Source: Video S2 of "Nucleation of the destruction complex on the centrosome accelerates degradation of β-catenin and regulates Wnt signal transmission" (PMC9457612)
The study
The authors ask how the destruction complex, the protein assembly that controls the stability of β-catenin in the Wnt pathway, is organised inside living cells, using fluorescent tags at endogenous genes, light-controlled proteins and simulations.

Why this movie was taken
To test the effect of switching on the Wnt receptor directly with light. Human 293T cells carry a red fluorescent tag (tdmRuby3) knocked into the β-catenin gene, so the grey signal reports β-catenin at its natural expression level. They also carry Cry2-LRP6c, a Wnt co-receptor part fused to a protein that clusters in blue light. Left: unstimulated cells (Light OFF). Right: cells stimulated with blue light throughout (Light ON); the blue square probably marks illumination. Both fields are from the same well. Spinning-disk confocal, live, 37 °C. Methods give microscope stimulation as 455 nm, 2 s pulses every 30 s. The printed clock runs from 0 to 15 h over 47 frames; the exact frame interval and scale are not given.

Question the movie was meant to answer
Does light stimulation of the co-receptor change the amount or distribution of β-catenin in the cells over time, compared with unstimulated cells?

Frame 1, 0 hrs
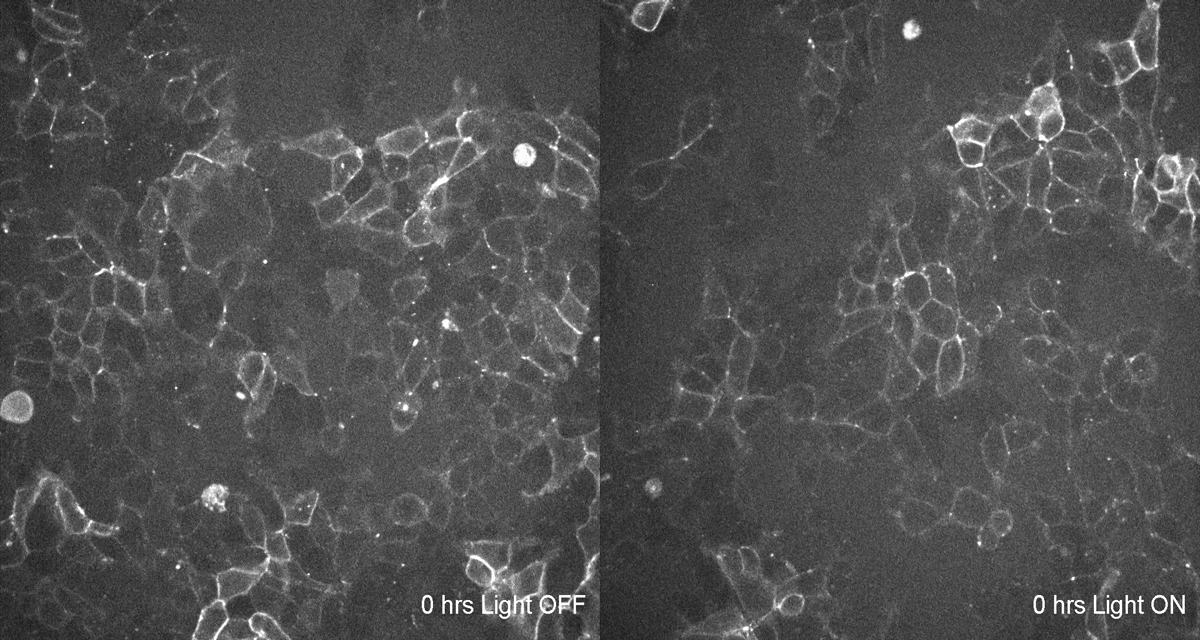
These human cells hold β-catenin in two pools with very different lifetimes. One pool is bound to cadherins at cell-cell junctions, where it helps link neighbours to the actin cytoskeleton and is protected from degradation. The other is free in the cytoplasm. From other work, the destruction complex (Axin, APC, CK1 and GSK3) phosphorylates this free β-catenin, marking it for ubiquitination and proteasomal breakdown, so it is made constantly but stays scarce. Wnt normally clusters LRP6, whose phosphorylated tail recruits Axin and inhibits GSK3. Here, Cry2-LRP6c should let blue light do the clustering without ligand, testing whether that alone lets β-catenin escape destruction, accumulate and reach nuclei.

At time zero both fields look like the Wnt-off state. Tagged β-catenin traces the contacts between cells as a thin mesh, while most cell interiors stay nearly as dim as the cell-free background. This fits a stable junctional pool and efficient clearance of the rest. Some brighter spots sit where several cells meet, but others are small puncta inside dim cells, away from any contact. These are probably destruction-complex assemblies holding β-catenin: in other work the complex forms micrometre-scale, membraneless puncta (PMC7562749). No other complex member is labelled here to confirm it. A few cells in the field to be lit already have brighter borders and cytoplasm, perhaps from higher expression. Isolated bright round bodies in both fields are probably dying or detached cells. The useful baseline is the dim interior of the majority, with its puncta.

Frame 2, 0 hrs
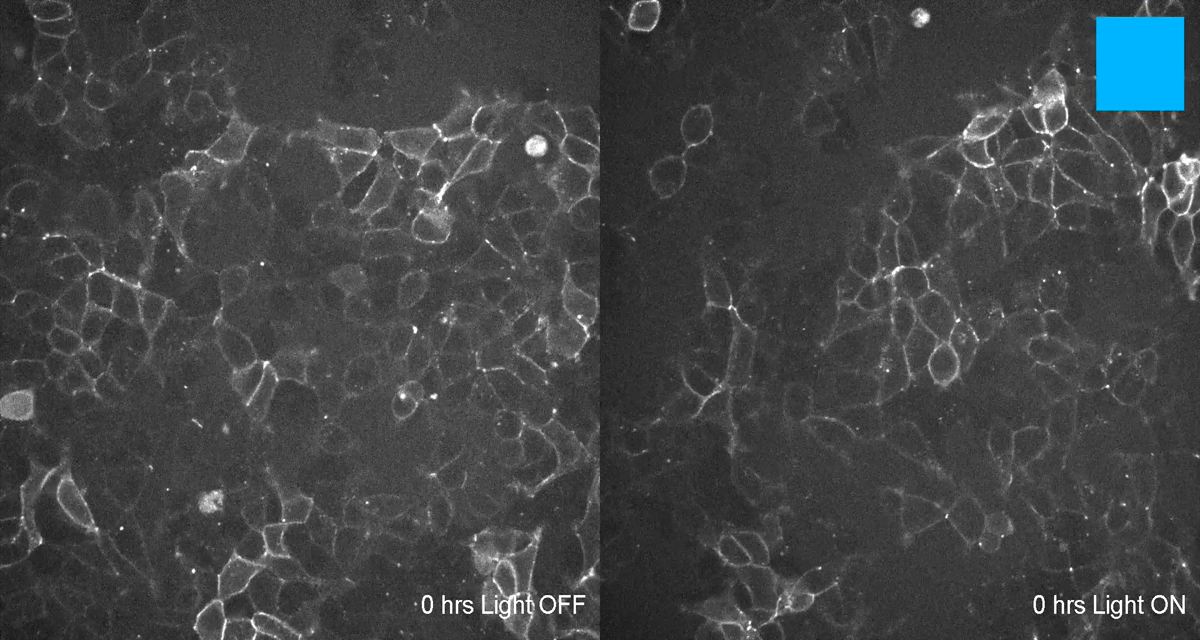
The illumination marker is now on, but β-catenin has not visibly accumulated in the lit cells: most interiors are still as dim as in the unlit field, and the label still sits mainly at contacts. Clearance therefore still appears to keep pace with synthesis. A lag is expected even if the receptor has already responded. In other work Cry2 clusters within seconds to minutes, but blocking degradation only lets β-catenin build up as fast as it is newly made. Receptor clustering itself cannot be seen here, because only β-catenin is shown.

What does change is cell shape. In both fields cells shift and remodel their borders while staying attached; in the lit field, one of the brighter cells at the colony edge has stretched sideways, still joined to its neighbour. Because unlit cells do this too, it is probably ordinary motility, with the junctional β-catenin pool carried along as contacts rearrange, rather than a Wnt response.

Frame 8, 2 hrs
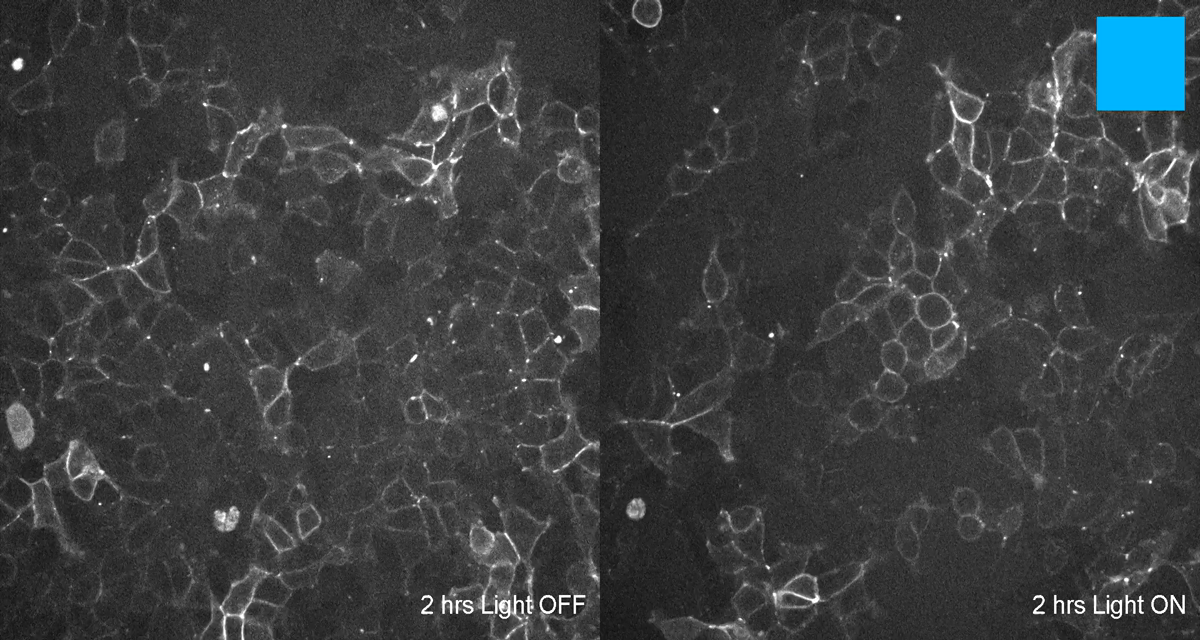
Β-catenin clearance still outpaces any build-up after about two hours of light. Most lit cells keep dim interiors outlined by junctional β-catenin, much like unlit ones, and puncta remain inside cells of both fields, about as numerous as at the start. A few lit cells look brighter inside, including the always-bright group at the colony edge, but unlit cells vary as much, so this is at most a hint of stabilisation. The lag is fairly long: in HAP1 cells, WNT3A raises cytoplasmic β-catenin detectably after about 45 minutes (PMC8341982). Light may activate the pathway more weakly than ligand, or a small rise may be lost in the background here.

Lit cells are dividing during this lag. In the central cluster one cell rounds up, pinches into a figure of eight and separates into two within the first hour, keeping β-catenin around its whole border. A second rounds and gives way to two adjoining cells soon after, and a third is now round. Junctional β-catenin therefore stays at the cortex through division. In the unlit colony edge, cells slide past one another while contacts lengthen, shorten and re-form, which points to normal motility and turnover at contacts.

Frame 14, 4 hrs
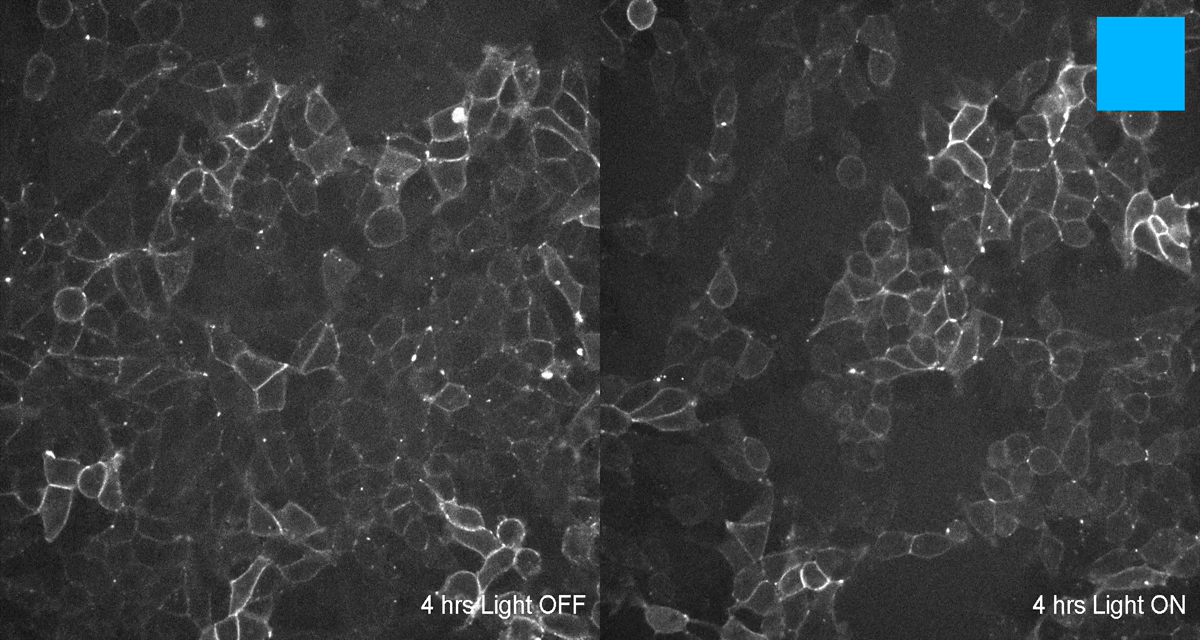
Β-catenin is probably beginning to escape degradation in the lit cells. Between about three and four hours, interiors in the central cluster and among the dim, scattered cells rise gradually to a faint grey, so whole cell bodies now stand out from the cell-free gaps, which stay dark. Because this includes cells that began dim, it is better evidence than the always-bright edge group. Most unlit interiors change less, although some unlit cells are also grey, so the difference is still small. A slow, diffuse rise is what partial inhibition of the destruction complex should give, with new synthesis filling the free pool. Nuclear enrichment is not yet distinguishable.

The junctional pool persists as lit cells pack together and shorten their contacts. The cell that had rounded up in the cluster gives way to smaller, closely apposed cells, consistent with division. Unlit cells also round up and rearrange, so these behaviours need not depend on light.

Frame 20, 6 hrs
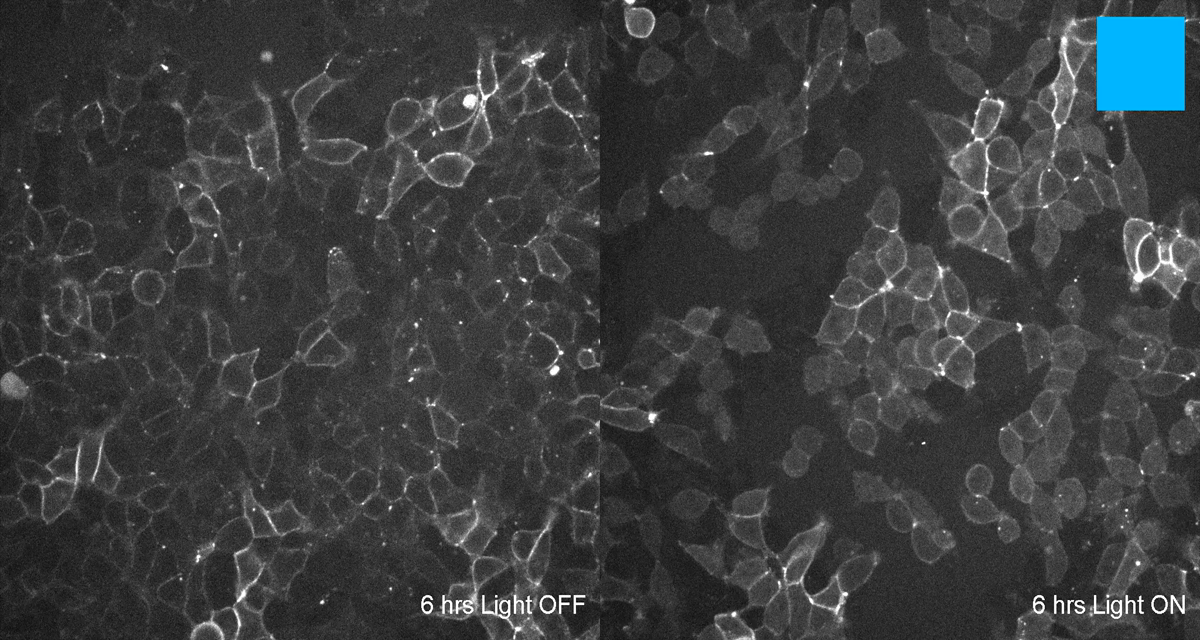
Light-driven co-receptor clustering now appears to be stabilising β-catenin across most of the lit population, which strengthens the tentative reading at four hours. Between four and six hours, the cytoplasm of lit cells brightens steadily. Scattered cells that were barely visible now stand out as evenly filled bodies against dark gaps, while most unlit cells remain dim inside their junctional outlines. The rise is gradual and shared by isolated and clustered cells, as expected if destruction is slowed in each cell while synthesis continues.

Puncta thin out at the same time. Isolated spots in the lit field fall by roughly a third, while those in the unlit field hold steady. If they are destruction-complex assemblies, their β-catenin content is dispersing as the free pool grows. Several lit cells still carry one or more, so dispersal is incomplete.

The new β-catenin is mostly diffuse. Many lit cells show no clear dark nucleus, so some has probably entered nuclei, but enrichment there is not resolved. Junctions stay bright, so this looks like an added free pool rather than release from cadherins. Lit cells are also somewhat more compact, and added thickness could contribute to the signal. A direct effect of blue light cannot be excluded without lit cells lacking Cry2-LRP6c.

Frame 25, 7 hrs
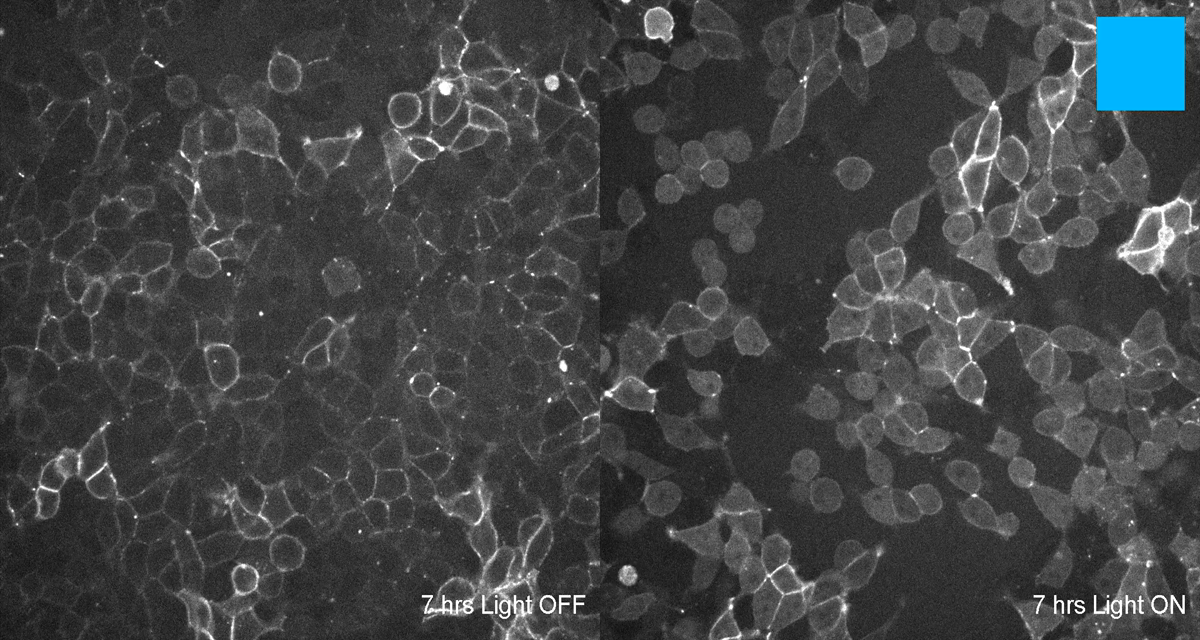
Β-catenin accumulates quickly in the lit cells, so destruction still lags behind synthesis and the free pool has not reached a new steady state. Typical lit cell bodies gain about a third in brightness above background between six and seven hours, one of the steepest rises so far, while unlit interiors do not change. Isolated cells with few or no contacts now appear as evenly filled bodies, and they are the best evidence for a free pool because junctional β-catenin contributes little there. Their nuclei are not dark, so β-catenin is probably present in both compartments, without clear nuclear enrichment. The unlit field is also more crowded, so the change within each field is more reliable than their absolute difference.

A few lit cells still hold bright puncta within the filled cytoplasm, so the puncta do not vanish the moment free β-catenin rises.

Junctions are remodelled without being lost: in the upper lit cluster, two strongly labelled cells elongate along a bright shared contact, while a neighbour extends a thin process that then shortens to a bright tip. In the unlit field, several rounded cells give way to smaller adjoining cells, consistent with division, and their interiors stay dim.

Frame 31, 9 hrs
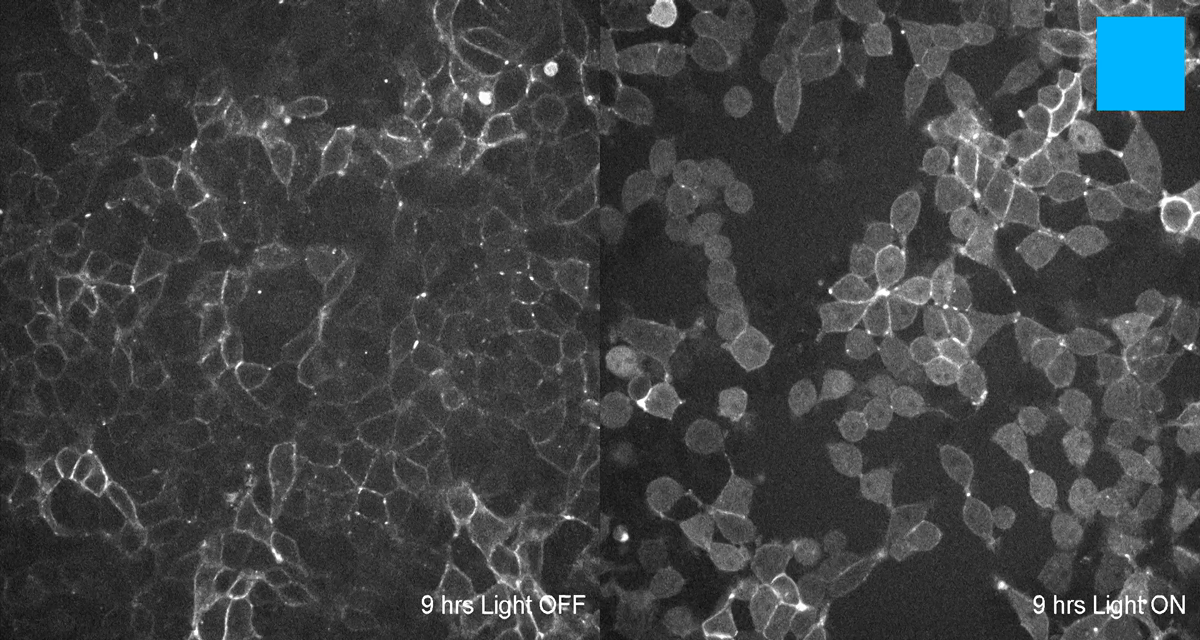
Β-catenin stays stabilised in the lit cells and keeps rising, by roughly a fifth above background since seven hours, so the destruction complex remains at least partly inhibited under continued light. Their cell bodies are evenly filled, while most unlit interiors stay dim between thin junctional outlines. Several lit cells show a small dark spot within a filled centre. These spots are probably nucleoli that exclude the protein, which would place β-catenin in the surrounding nucleoplasm. That strengthens the earlier inference of nuclear entry, although nuclei are no brighter than cytoplasm, so enrichment is still not shown. Bright puncta are now about half as common in the lit field as in the first hours, and the unlit field keeps its own, so their loss goes with the response rather than with time.

Cadherin-bound β-catenin also remains. In the central lit cluster, cells converge into a rosette with label concentrated where their borders meet, and a neighbouring lit pair stays joined through a small bright contact. The bright edge group compacts and rounds by nine hours, with intense label at its border. Unlit cells rearrange too, so this remodelling is probably ordinary motility.

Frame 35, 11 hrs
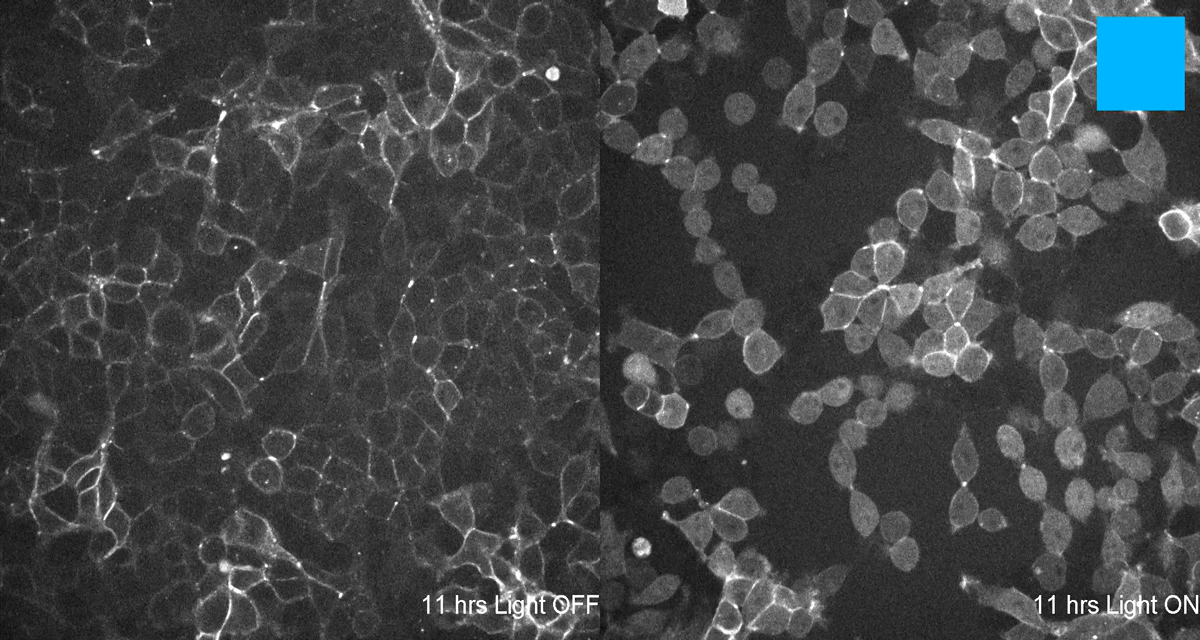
Β-catenin clearance remains suppressed in the lit cells, and the free pool is still filling: typical cell bodies gain about another tenth in brightness since nine hours, and isolated cells rise more. Synthesis therefore still exceeds the remaining degradation. In HAP1 cells WNT3A brings β-catenin to a plateau by about four hours, whereas GSK3 inhibition keeps raising it beyond that (PMC8341982); the long rise here is closer to the second pattern, perhaps because repeated light pulses sustain the input. More cell centres show dark, probably nucleolar, spots within filled nucleoplasm, which supports nuclear entry, but general enrichment is still not shown. Rounder cells also affect brightness.

An unlit cell offers a useful contrast: it rounds up with β-catenin around its border, then gives way to two adjoining cells with bright outlines and dim interiors. This is probably division, with junctional label kept while the free pool stays low.

Lit junctions strengthen where cells pack together, especially in the central clusters, perhaps because more β-catenin is available to cadherins, though contact compaction could do the same. Between clusters, a cell with a long process blurs as it leaves the focal plane, so its fading is not β-catenin loss.

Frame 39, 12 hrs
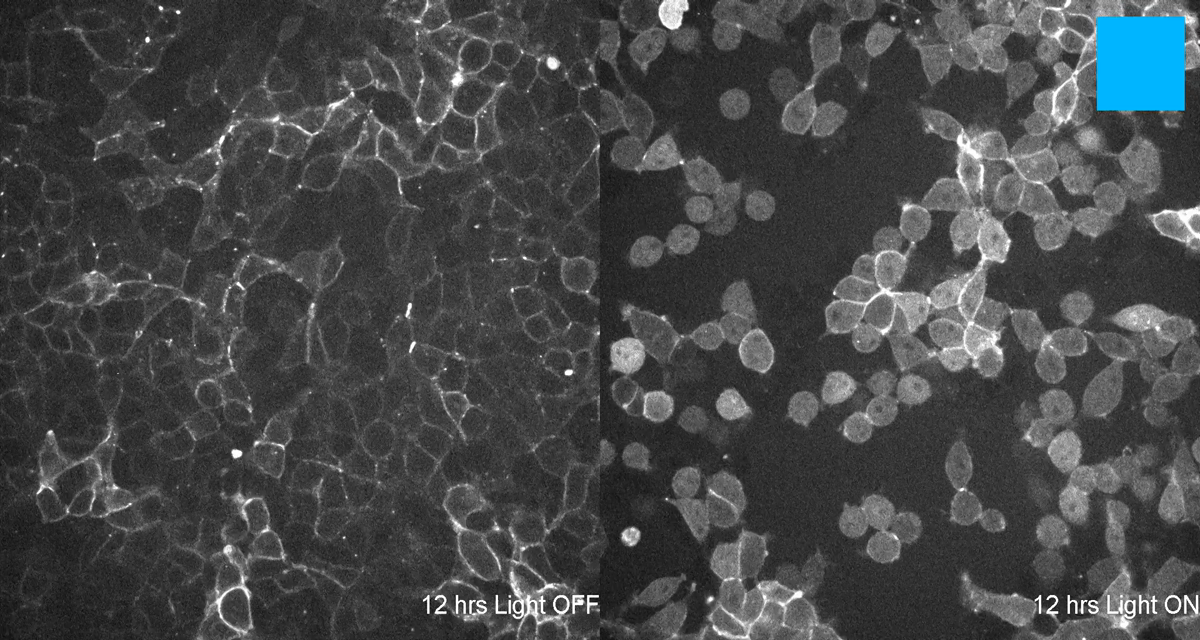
The free β-catenin pool in lit cells is still rising: typical cell bodies brighten by about another tenth over this hour, and isolated cells by slightly more, while unlit interiors do not change. Synthesis and the remaining degradation are therefore not yet in balance, and the destruction complex stays at least partly inhibited. Dark, probably nucleolar, spots persist within filled centres, again without clear nuclear enrichment. Bright puncta have become scarce in lit cells, whereas unlit cells still carry many.

Loose contacts offer a useful test. A chain of lit cells breaks early in the interval, and its members round up and regroup; another chain gathers into a compact foursome. Their cell bodies stay filled throughout, so the diffuse pool does not depend on a particular contact. The central rosette, by contrast, keeps its strong junctional label, so adhesion is not generally lost.

The always-bright edge group spreads again after rounding, which makes its earlier compaction look like reversible motility. Unlit cells also remodel, and one low in the field pinches into two adjoining cells, probably dividing, while most unlit interiors stay dim.

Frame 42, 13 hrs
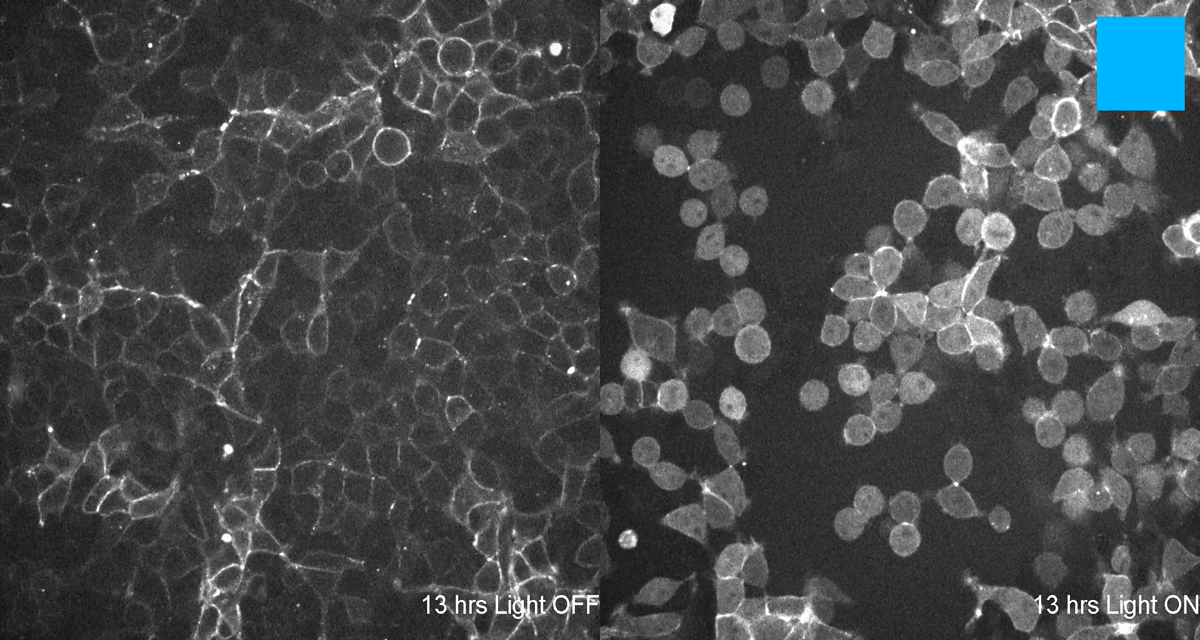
The free β-catenin pool in lit cells now levels off: cell bodies are about as bright as an hour ago, after rising through every earlier interval since four hours. Synthesis and the remaining degradation have therefore probably come into balance at a higher level. Small dark, probably nucleolar, spots persist without clear nuclear enrichment. Loose lit cells regroup into new chains, joined by small bright contacts, while their diffuse label barely changes.

Cells in mitosis help test the earlier thickness caveat. Between the two upper lit clusters, a brightly filled cell rounds up and shows a dark bar across its middle, probably the metaphase plate, from which chromosomes exclude β-catenin. At least two unlit cells also round up in the upper colony, with β-catenin around the whole border but dim interiors. Rounding alone therefore does not produce the evenly filled look of lit cells.

Not every lit cell responds: a pair beside bright round cells keeps dark interiors between labelled borders. These cells may express too little Cry2-LRP6c, although this is a guess. If so, they would argue against blue light itself stabilising β-catenin. The central rosette loosens at its edge as one cell pulls away, but its bright shared junction remains.

